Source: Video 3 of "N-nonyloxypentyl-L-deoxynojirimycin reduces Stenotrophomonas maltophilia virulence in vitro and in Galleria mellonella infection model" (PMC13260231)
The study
The authors test whether L-NPDNJ changes the virulence of S. maltophilia strain K279a. In one part, they put cell-free culture supernatants (diluted 1:8) from bacteria grown with or without the compound on layers of A549 human lung epithelial cells and film the layers.

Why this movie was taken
By its number, it is the control of a set of three; the frames carry no treatment label. The A549 cells were grown to a confluent layer, placed in serum-free DMEM for 6 h, then filmed in serum-free DMEM with, as we read the text, no bacterial supernatant and no compound. Single-panel phase contrast, 10x objective, no fluorescent marker, 37 °C and 5% CO2. The stated timing is one image every 10 min for 2.5 h, but the file has 31 frames, which would fit about 5 min per frame over that time; the interval is therefore unsure. No clock is printed. Scale bar 50 µm.

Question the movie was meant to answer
How do the shape of the cells and the cover of the layer behave over 2.5 h without any bacterial supernatant?

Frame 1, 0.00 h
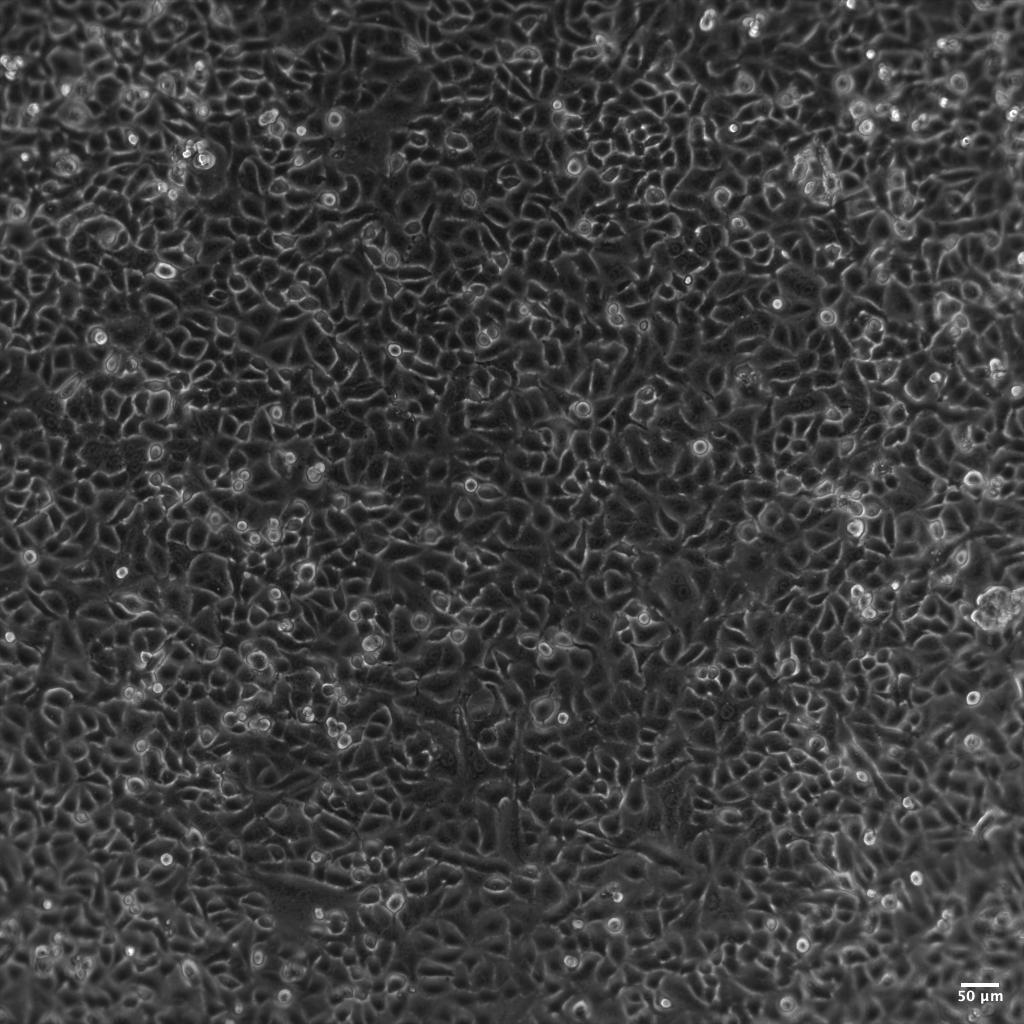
A549 cells, a human lung adenocarcinoma line with some alveolar type II features, form a closed layer here, each cell spread on the substrate and pressed against its neighbours. In such epithelial cells, integrins grip the matrix, cadherin junctions hold cells together, and actomyosin pulls against both, so a cell's flat shape reflects a balance of tension and adhesion. Work on S. maltophilia has shown that its secreted proteases, notably StmPr1, can break these attachments, making A549 cells round up and detach. This movie, apparently the control, tests whether the layer keeps its shape and cover without supernatant, after 6 h without serum.

At the start, adhesion is holding: polygonal to slightly elongated cells meet along phase-bright borders, and I see no clear cell-free gap. The darker, smoother patches are probably very broad, thin cells rather than bare substrate; in the close-up, one seems to show a nucleus within a wide, flat body. Packing is uneven, as is common in this line, which does not form a highly ordered epithelium. Scattered round, refractile cells and a few clumps sit on or in the layer. Some may be in mitosis, others dying or loosely attached; one frame cannot separate these. Some rounding therefore exists at baseline, so only a spreading increase would signal loss of adhesion.

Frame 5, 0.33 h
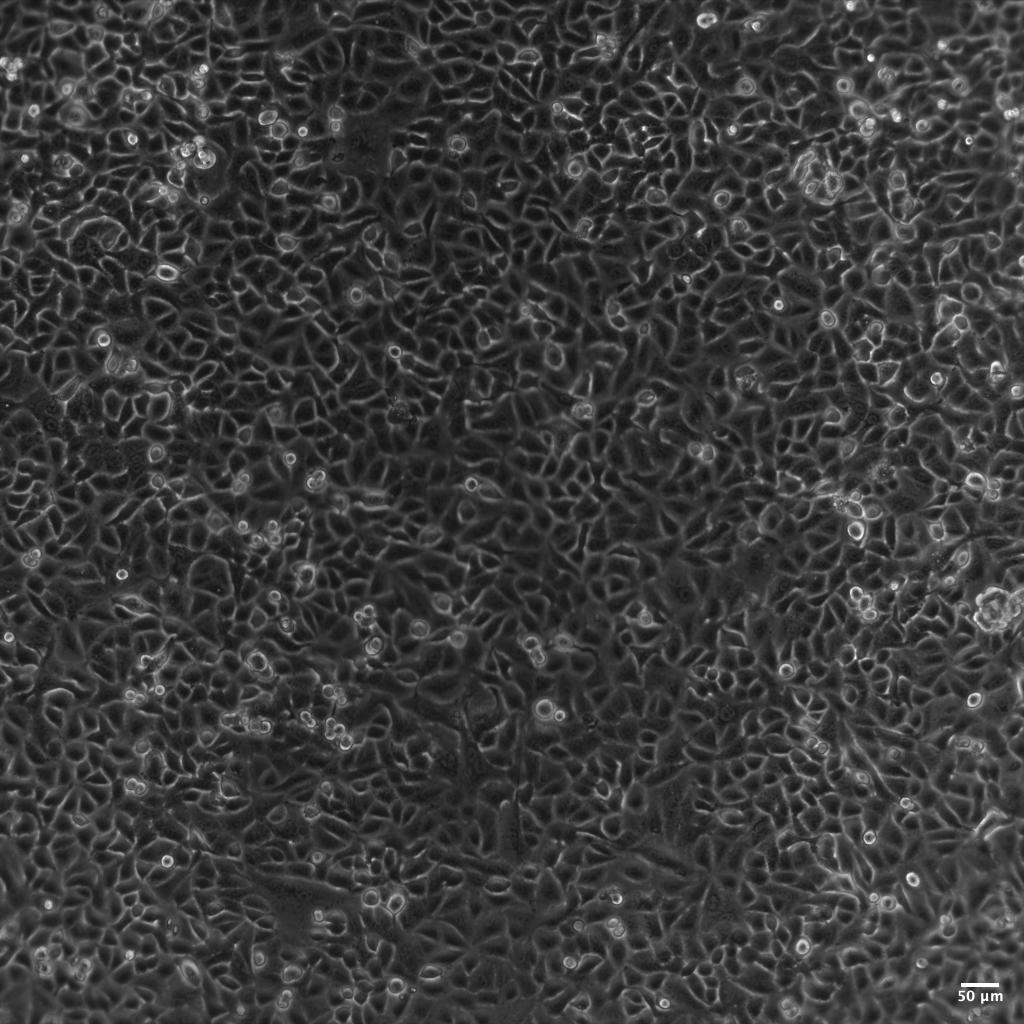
The layer keeps its cover while individual cells go through mitosis, so at least some of the baseline rounding belongs to the cell cycle. One round, refractile cell in the close-up lengthens by the next frame, then resolves into two touching daughters that stay in place among flat neighbours. Two more round cells elsewhere also appear to become pairs. In dividing animal cells, loosened focal adhesions and a stiff actomyosin cortex round the cell up, then a RhoA-driven contractile ring pinches it in two; that probably happens here, within one or two frames.

A few previously flat sites now hold round cells, probably entering mitosis, while another round cell loses its bright rim and may be respreading. Division after 6 h without serum is plausible: in other human cells, those already well advanced in the cycle when mitogen signalling stops usually reach mitosis before their CDK2 activity decays (PMC10338338), and A549 carries KRAS G12S (PMC7926983). Neighbouring cells keep their shape and contacts and no gap opens, so rounding remains local, with no sign of spreading loss of adhesion.

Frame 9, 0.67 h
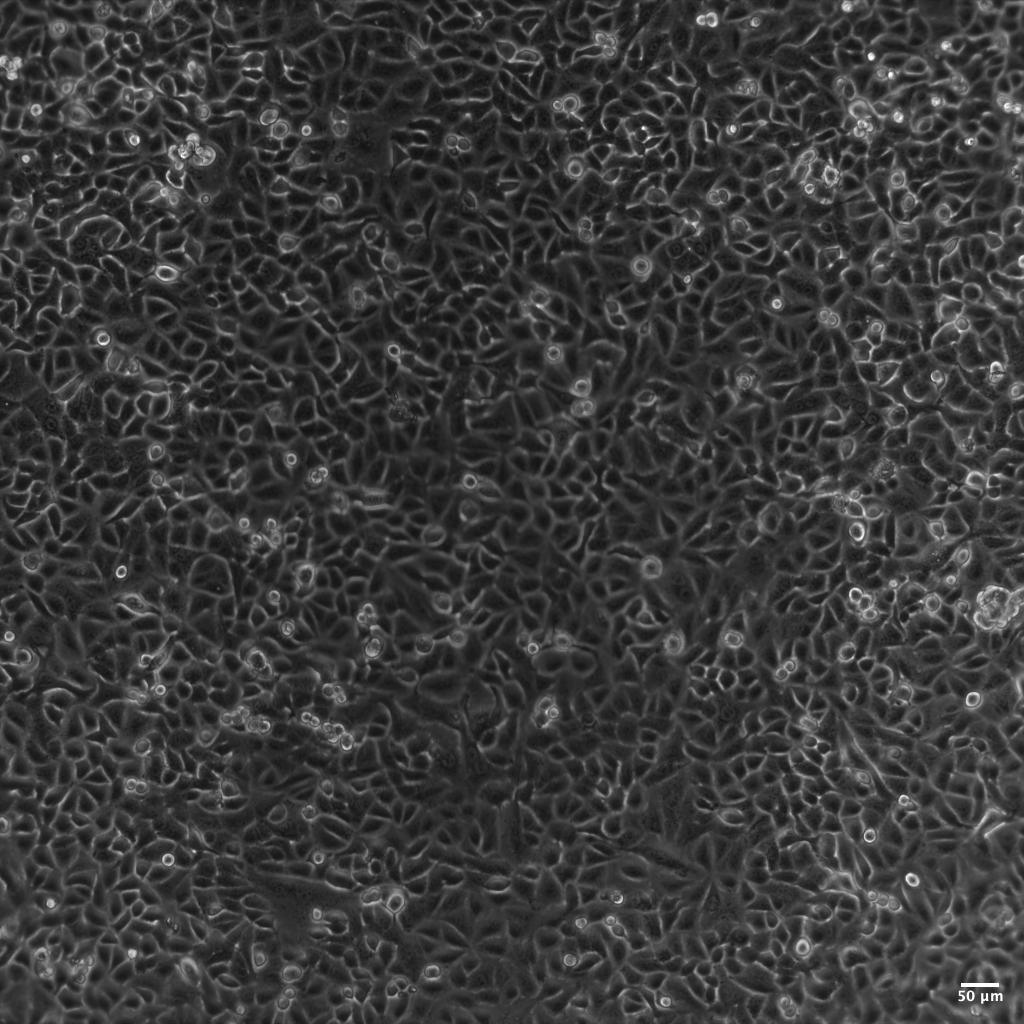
The layer is still turning cells over through mitosis, and the later phase is now visible: daughters flatten back into the sheet. The touching pair left of centre in the close-up loses its refractile rims over about three frames and merges into the flat layer, probably as integrin adhesions rebuild and the stiff mitotic cortex relaxes. Nearby, an oval refractile cell becomes two daughters within a single frame and they remain a compact pair.

Meanwhile, at least three flat cells round up over about two or three frames, some 10-15 min if the interval is 5 min. Each stays in place, ringed by flat neighbours, which fits mitotic entry better than loss of adhesion, although none of the three has divided yet. Below the layer's centre, a large round cell touched by a small refractile one elongates over the last two frames and shows a waist by 0.67 h. It is probably starting to divide, although the small body partly hides the cleft.

Neighbours remain joined and no gap opens, so rounding is still scattered and, at least in dividing cells, reversible.

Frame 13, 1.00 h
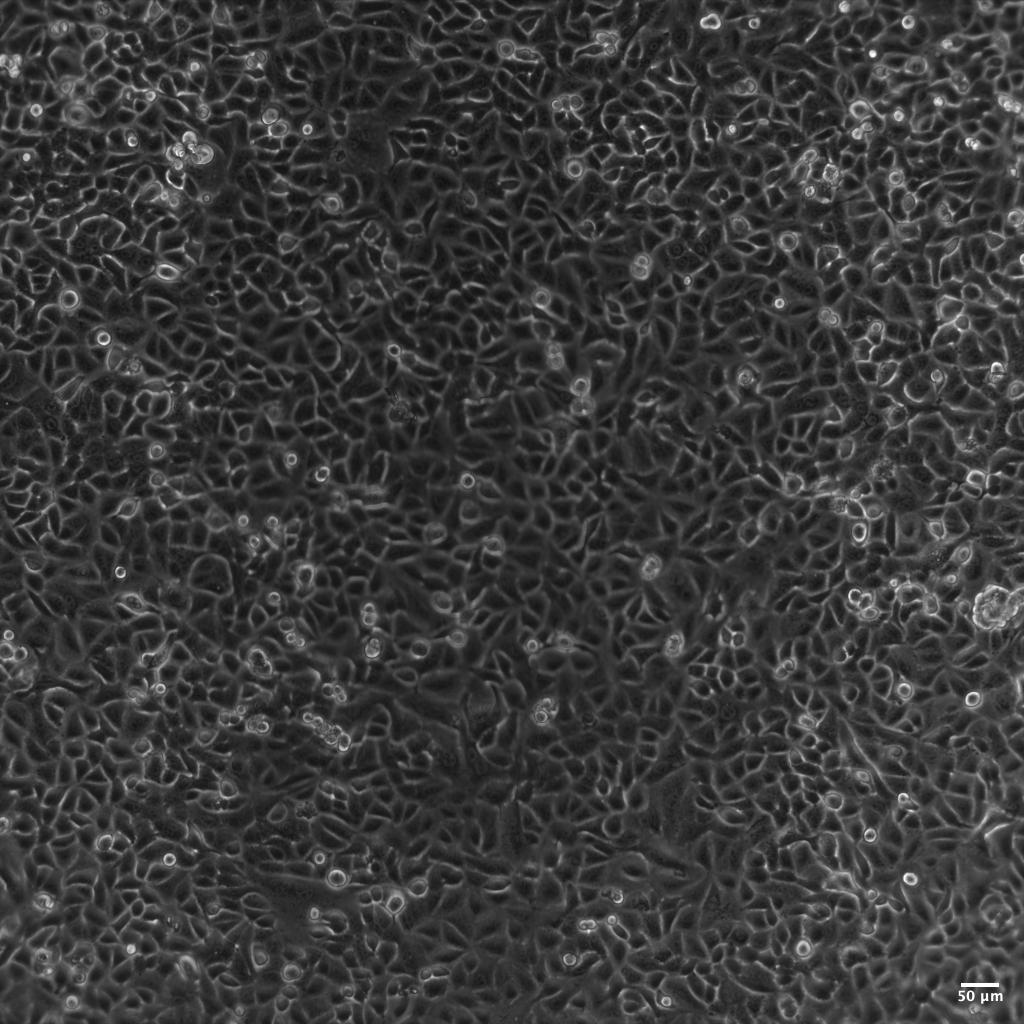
Mitosis keeps running in several places at once, and it now accounts for more of the rounding. At least two cells that were single and round at 0.67 h, both in the middle of the layer, are now touching pairs. One kept its round shape for about two frames, then lengthened and split, as expected when anaphase is followed by contraction of the actomyosin ring. A pair in the close-up has meanwhile flattened back among its neighbours.

Fresh cells also enter rounding: near the lower left, a flat cell draws in over about three frames into a refractile sphere, and others follow elsewhere. Integrin adhesions probably loosen while the cortex stiffens and the cell swells. The waisted cell below centre stays uneven and two-lobed, with the small round cell now lying across it. Slow division remains the likelier reading, but death is not excluded.

Near the left edge, a cell rounds up in place beside an already round neighbour. Near the upper right, a bright round body enters the field without any opening beneath it, so it is probably a loose cell on top. The layer's contacts and cover hold.

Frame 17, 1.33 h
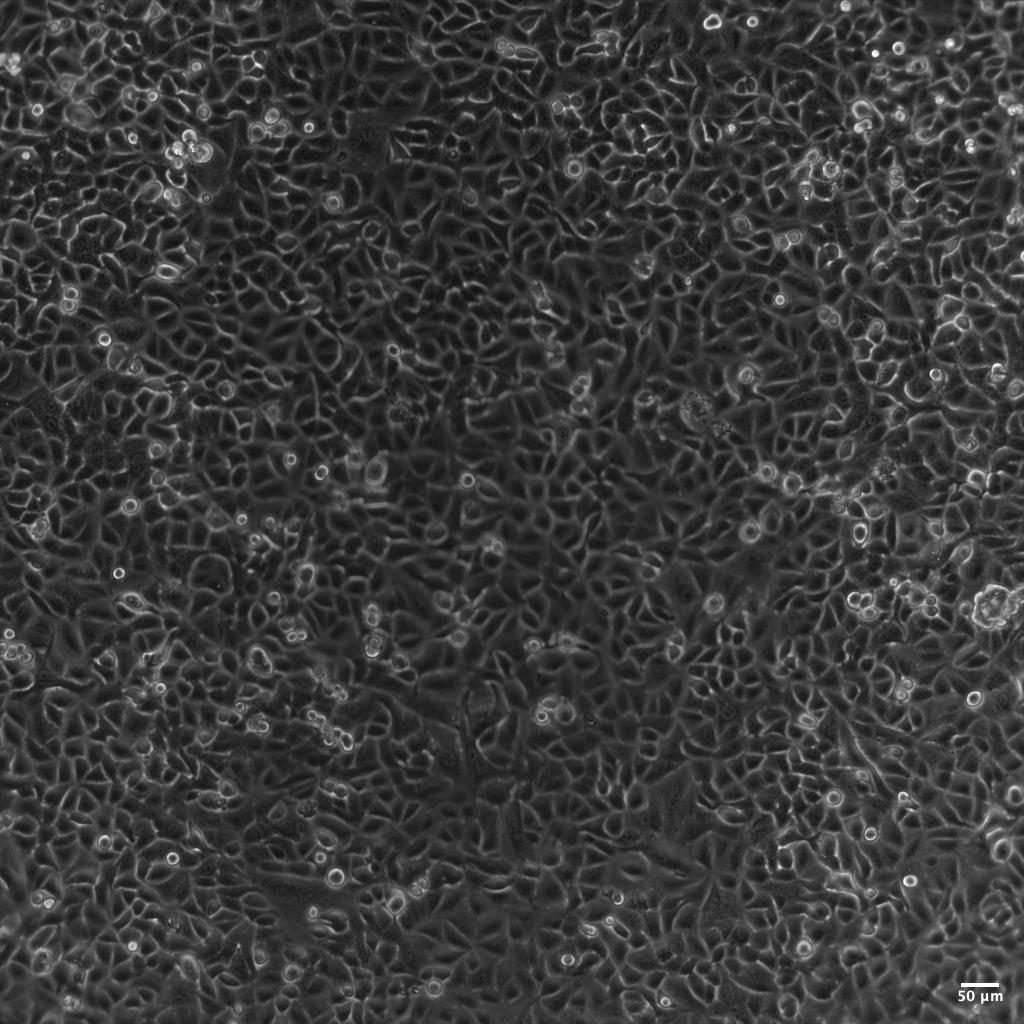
The layer now shows the whole mitotic sequence, with daughters rebuilding their adhesion as other cells release theirs. In the close-up, one refractile cell near the left side splits by the second frame, and its daughters lose most of their bright rims over the next two or three. A second pair just below follows more slowly. Toward the right, a round cell turns lumpy for a frame and then resolves into two daughters, so brief surface irregularity can accompany division, perhaps from cortical blebbing during cytokinesis. At least two more single round cells elsewhere become pairs.

Several flat cells draw in over two or three frames, probably entering mitosis. One lies beside the uneven, two-lobed cell below centre and is round by 1.33 h, so the apparent extra lobe there is a separate cell. Right of centre, a small cell has become speckled by 1.00 h, and at 1.17 h a broad flat neighbour turns granular over about 35 µm. Its old outline persists and its texture keeps changing between frames, which fits surface blebbing, probably of a dying cell, better than settled debris. No gap opens there: contacts and cover hold, and rounding remains scattered.

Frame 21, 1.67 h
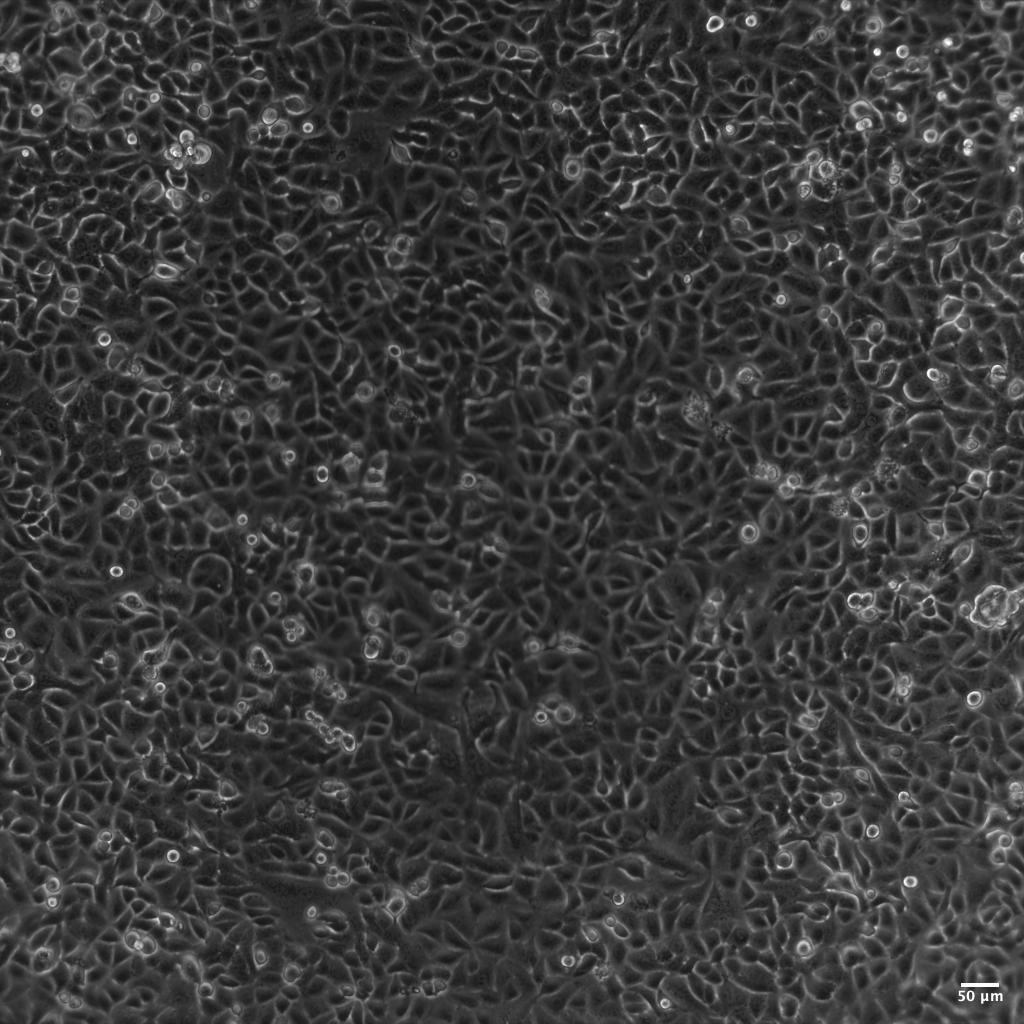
Division continues at a similar pace, with entry, splitting and respreading all under way within the same closed sheet. In the close-up, an oval refractile cell at the left edge becomes two stacked daughters in about two frames. Near the lower right, a round cell holds its shape for a frame, then yields a pair that is already losing its bright rim. Older pairs nearby have nearly merged into the layer, and round cells elsewhere have become pairs. Two or three flat cells toward the upper left round up, so entry has not stopped.

One round cell at the right edge of the close-up stays smooth for four frames, then turns knobbly and two-lobed in one. This is probably cytokinesis with cortical blebbing, as seen before. The group below centre now separates into three cells: the small refractile one, a paler cell sinking back into the layer, and the neighbour that rounded up by 1.33 h and is still round. That is not one cell fragmenting.

The older granular patch persists without a gap, and neighbours stay flat and joined: no loss of adhesion is spreading.

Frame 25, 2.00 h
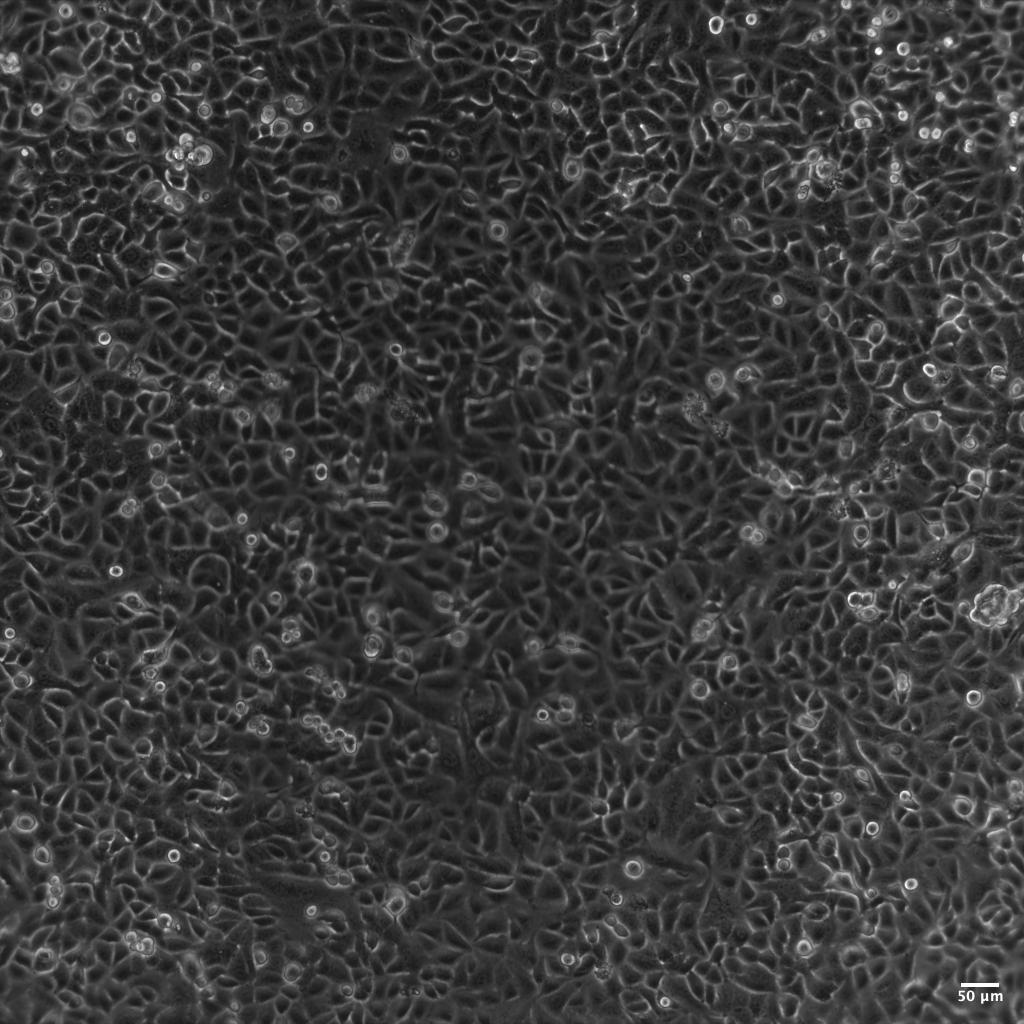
The sheet is still admitting cells to mitosis and taking daughters back. In the close-up, a round cell just above centre keeps its shape for about two frames, turns uneven, then becomes a touching pair by 1.92 h, as expected of anaphase followed by ring contraction. Below it, a pale cell rounds up and looks oval and partly cleft by 2.00 h, probably starting cytokinesis. Two neighbours nearby and one at the top draw in over one or two frames and remain single, probably before anaphase.

The knobbly cell in the upper middle of the close-up is a pair of daughters by 1.75 h. These and the neighbouring pair lose their bright rims and sink back into the layer, so its uneven surface belonged to division. In the group below centre, the large round cell lengthens at 1.83 h and is a touching pair by 2.00 h, while the small refractile cell beside it stays unchanged. The shape changes there come from division next to a cell that does not divide.

Other small, very bright cells neither divide nor flatten; these are probably loose or dead cells on top. Contacts and cover hold.

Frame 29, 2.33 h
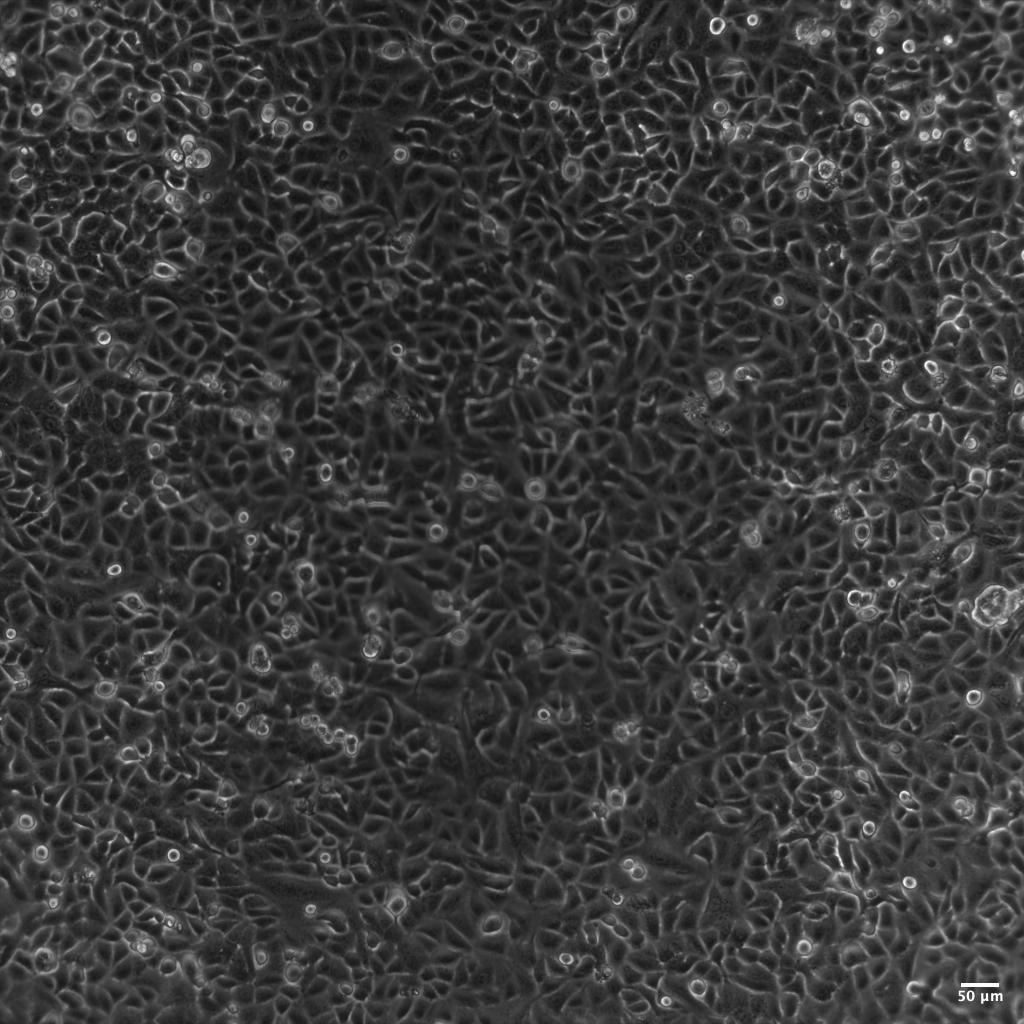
The layer keeps dividing without giving up cover, and one earlier guess is supported: in the upper right of the close-up, the pale, partly cleft cell separates into two daughters by 2.08 h, loses its bright rim and is nearly flat by 2.33 h, as expected when daughters rebuild their integrin adhesions after cytokinesis. Of the two round cells just below it, one becomes a touching pair by 2.17 h. The other stays round and single until 2.25 h, then lengthens and shows a waist by 2.33 h, so it too was waiting for anaphase.

Below the layer's centre, another cell stays smooth until 2.08 h, lengthens, then splits by 2.25 h. Entry continues too: at the close-up's right edge, a flat cell draws in over about two frames into a refractile sphere.

Thin dark lines sharpen between a few cells low in the close-up; these may be narrow clefts or slender cell edges, but none widens into a gap. Rounding remains scattered, and the cells around it stay flat and joined.

